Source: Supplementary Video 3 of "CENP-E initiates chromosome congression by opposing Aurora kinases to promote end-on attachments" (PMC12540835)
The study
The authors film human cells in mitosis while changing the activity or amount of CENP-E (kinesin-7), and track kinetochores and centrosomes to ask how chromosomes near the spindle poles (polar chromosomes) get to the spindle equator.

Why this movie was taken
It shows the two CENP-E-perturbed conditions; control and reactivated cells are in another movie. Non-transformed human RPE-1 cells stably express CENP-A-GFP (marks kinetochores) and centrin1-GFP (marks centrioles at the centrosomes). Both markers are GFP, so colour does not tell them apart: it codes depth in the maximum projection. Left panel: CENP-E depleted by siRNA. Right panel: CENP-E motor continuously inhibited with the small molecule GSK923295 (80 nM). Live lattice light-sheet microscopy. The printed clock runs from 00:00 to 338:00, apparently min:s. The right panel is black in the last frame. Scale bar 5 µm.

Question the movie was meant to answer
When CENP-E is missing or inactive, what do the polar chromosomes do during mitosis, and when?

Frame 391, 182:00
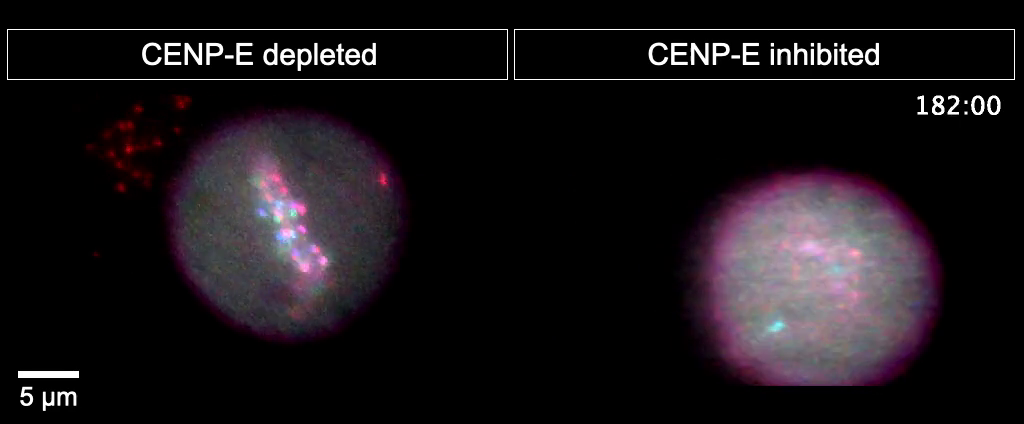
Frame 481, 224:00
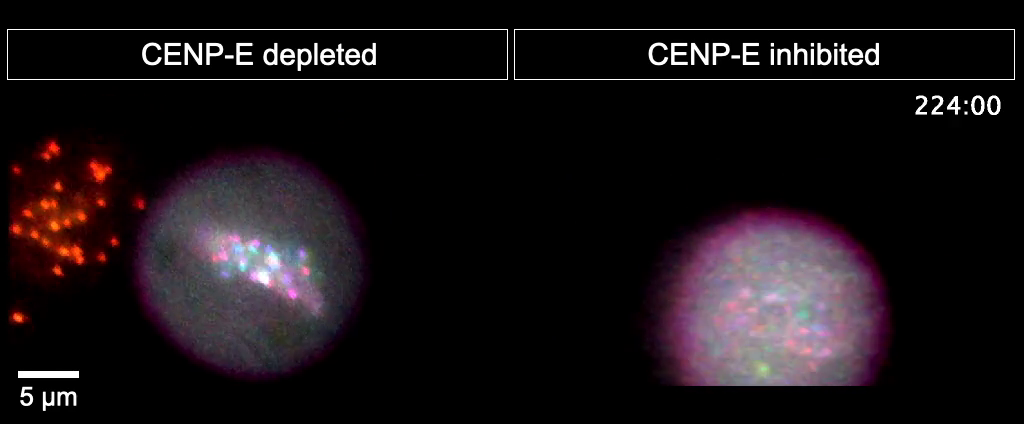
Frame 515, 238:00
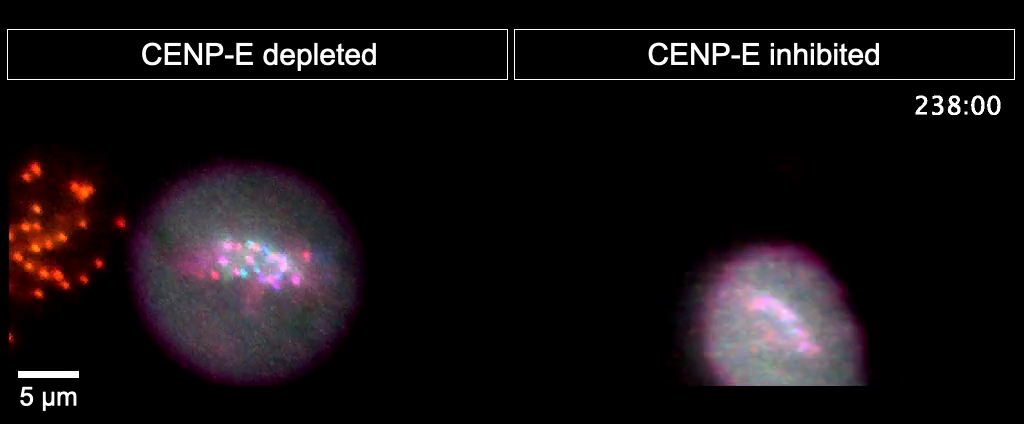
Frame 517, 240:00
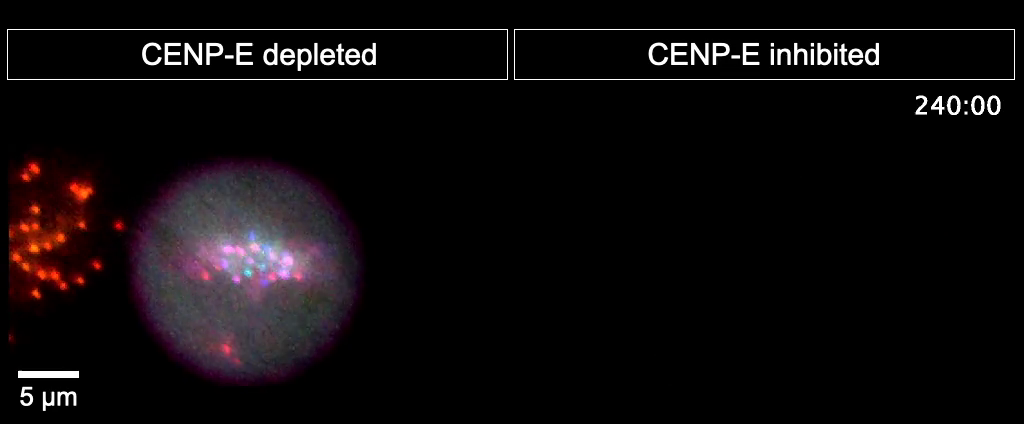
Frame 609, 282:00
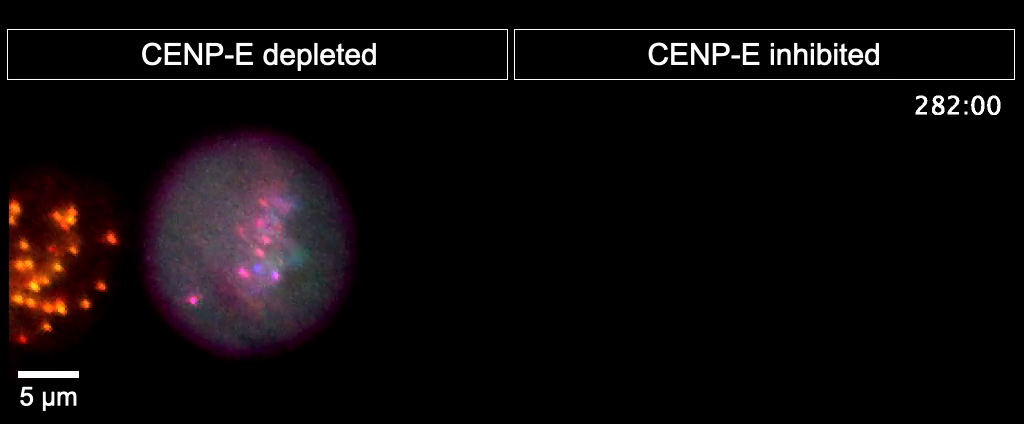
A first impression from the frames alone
Anaphase waits about two hours after the last visible polar chromosome joins the plate. Frames: the last visible polar pair merges with the plate by about 176-178 min, yet sisters separate only at about 304-310 min. A control cell filmed in the same way takes 6-8 min from plate to separation (per the notes). Knowledge: alignment normally satisfies the checkpoint within minutes, and CENP-E has reported links to BubR1 and checkpoint signalling. Inference: congression may not be the only rate-limiting step. Immature attachments on aligned kinetochores, slow checkpoint silencing without CENP-E, a hidden unaligned chromosome, or light stress could each hold the cell. Only one cell shows it.

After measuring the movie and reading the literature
Late division without CENP-E; alignment time uncertain
One human cell lacking the chromosome motor CENP-E divided about two hours after its last clearly visible stray chromosome joined the middle, but one spindle pole drifted in and out of view and showed what may be another stray chromosome more than an hour later, so the true waiting time cannot be read from this movie.

The deciding test, a count of every kinetochore in the full depth stacks, cannot be run on this projection, and there is no checkpoint marker. What follows concerns one cell.

A dividing cell waits until every chromosome is attached to both spindle poles, then separates its sister chromatids within minutes. In the one CENP-E-depleted cell, the last clearly visible polar chromosome reaches the plate at about 170-178 min and sisters part at 306 min. This gap, about 128 min, is seen. One control cell takes about 6 min from a tidy plate and one reactivated cell about 18-20 min from its last polar chromosome. The frame rate and the stated 2-min interval do not quite agree, so the minutes follow the printed clock.

What is not shown is that the cell was fully aligned all that time. A polar spot is bright in only 15 of 108 sampled frames between 375 and 589. It has an end colour of the depth scale and flickers. In one window it appears when the neighbouring cell dims (rho -0.70), as clipping would give; in two others the link is not significant (rho -0.34 and -0.18). I infer, without proof, that the pole sat at the edge of the displayed depth.

At 240-252 min the polar signal is enlarged: 7 of 8 spots measured have two peaks about 1-1.3 um apart, and 7 of 8 exceed every single centrosome measured (at most 223 px), within the range when polar kinetochores were plainly present (190-501 px). Against this, frames 537 and 541 do not show a large pair, two peaks also occur at centrosome size, and only 2 of 12 known polar frames have two peaks. Separated centrioles remain possible. From about 276 min there is one spot, which enters one daughter. If the extra body was a chromosome, the true wait was about 30-56 min.

Fig. 1c, apparently this cell, points the other way: at 210 min a full plate, no polar kinetochore outside the centrosome circles, and no anaphase. A real delay, or a chromosome that fell back, stays in play.

The paper does not discuss this interval in the passages read. Long mitosis after CENP-E loss is known; the nearest paper opened reports that 35% of inhibitor-treated RPE1 cells delay, then divide. What is left as new is one uncertain interval. The plate does not scatter, so cohesion fatigue is unlikely; light stress is untested.

Verdict: a real late anaphase in one cell, cause untested, with an alignment time that this projection cannot fix.

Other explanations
(1) True delay of about two hours after full alignment, from unstable attachments or slow checkpoint silencing. For: no clear polar pair at 180-240 min; Fig. 1c at 210 min looks aligned and not in anaphase. Against: the poles are mostly unseen and an extra polar body may be present at 240-252 min; 1 cell, no checkpoint marker. About 25%. (2) Light or long-imaging stress. For: illumination can prolong mitosis (abstract of PMC10620154). Against: the authors state minimal phototoxicity; control and reactivated cells divide promptly, but after shorter exposure, so this is not a fair test. About 15% as main cause. (3) An aligned chromosome fell back to the pole and realigned; fits Fig. 1c plus the later polar body. About 10%. (4) Cohesion fatigue: plate half-width mostly 10-13 px (about 1 um) from frame 395 to 587 without scattered chromatids; <5%. (5) Clock error: labels run steadily where checked, but image rate and stated interval disagree; would change the minutes, not the order of events; low.

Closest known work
Nearest: PMC3149067 (opened): RPE1 cells with a CENP-E inhibitor; 35% delayed in mitosis then entered anaphase, 35% scattered chromosomes at 362+/-62 min after NEBD, 30% stayed arrested. Same: long mitosis with most chromosomes on the plate, then anaphase. Differs: inhibitor, not depletion; no last-alignment-to-anaphase time in the passages read. Left as new: only one uncertain interval in one siRNA cell. PMC4673239 (opened): checkpoint arrest for hours with as few as one visible chromosome near each pole; differs: no late full alignment. PMC11693568 (opened): CENP-E knockout HeLa, mild metaphase arrest, Mad1 and BubR1 on misaligned kinetochores; fixed staining, no wait measured in passages read. PMC12540731 (opened): sister paper measuring duration of mitosis and polar residence time; the wait itself not in passages read. Abstract only: PMC4058087, fly cenp-meta mitotic delay; PMC10620154, light prolongs mitosis.

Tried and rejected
Automatic off-plate spot detection failed in some late frames (merged mask, rotating plate, anaphase); those rows are not used and spots were measured at hand-placed positions. The idea that the spot at 591-683 is a lagging chromosome was rejected: mostly one centrosome-sized body that goes to one daughter (frame 657 shows two peaks, 1.9 um). A cyan signal right of the plate at 589-651 fits a tilted plate and was not counted as unaligned; this was judged by eye. Cohesion fatigue rejected: no plate scattering. Late fall of plate signal cannot be read as bleaching or loss because of tilt and display scaling. Peak number rejected as a marker of polar kinetochores (2 of 12 known-polar frames have two peaks).

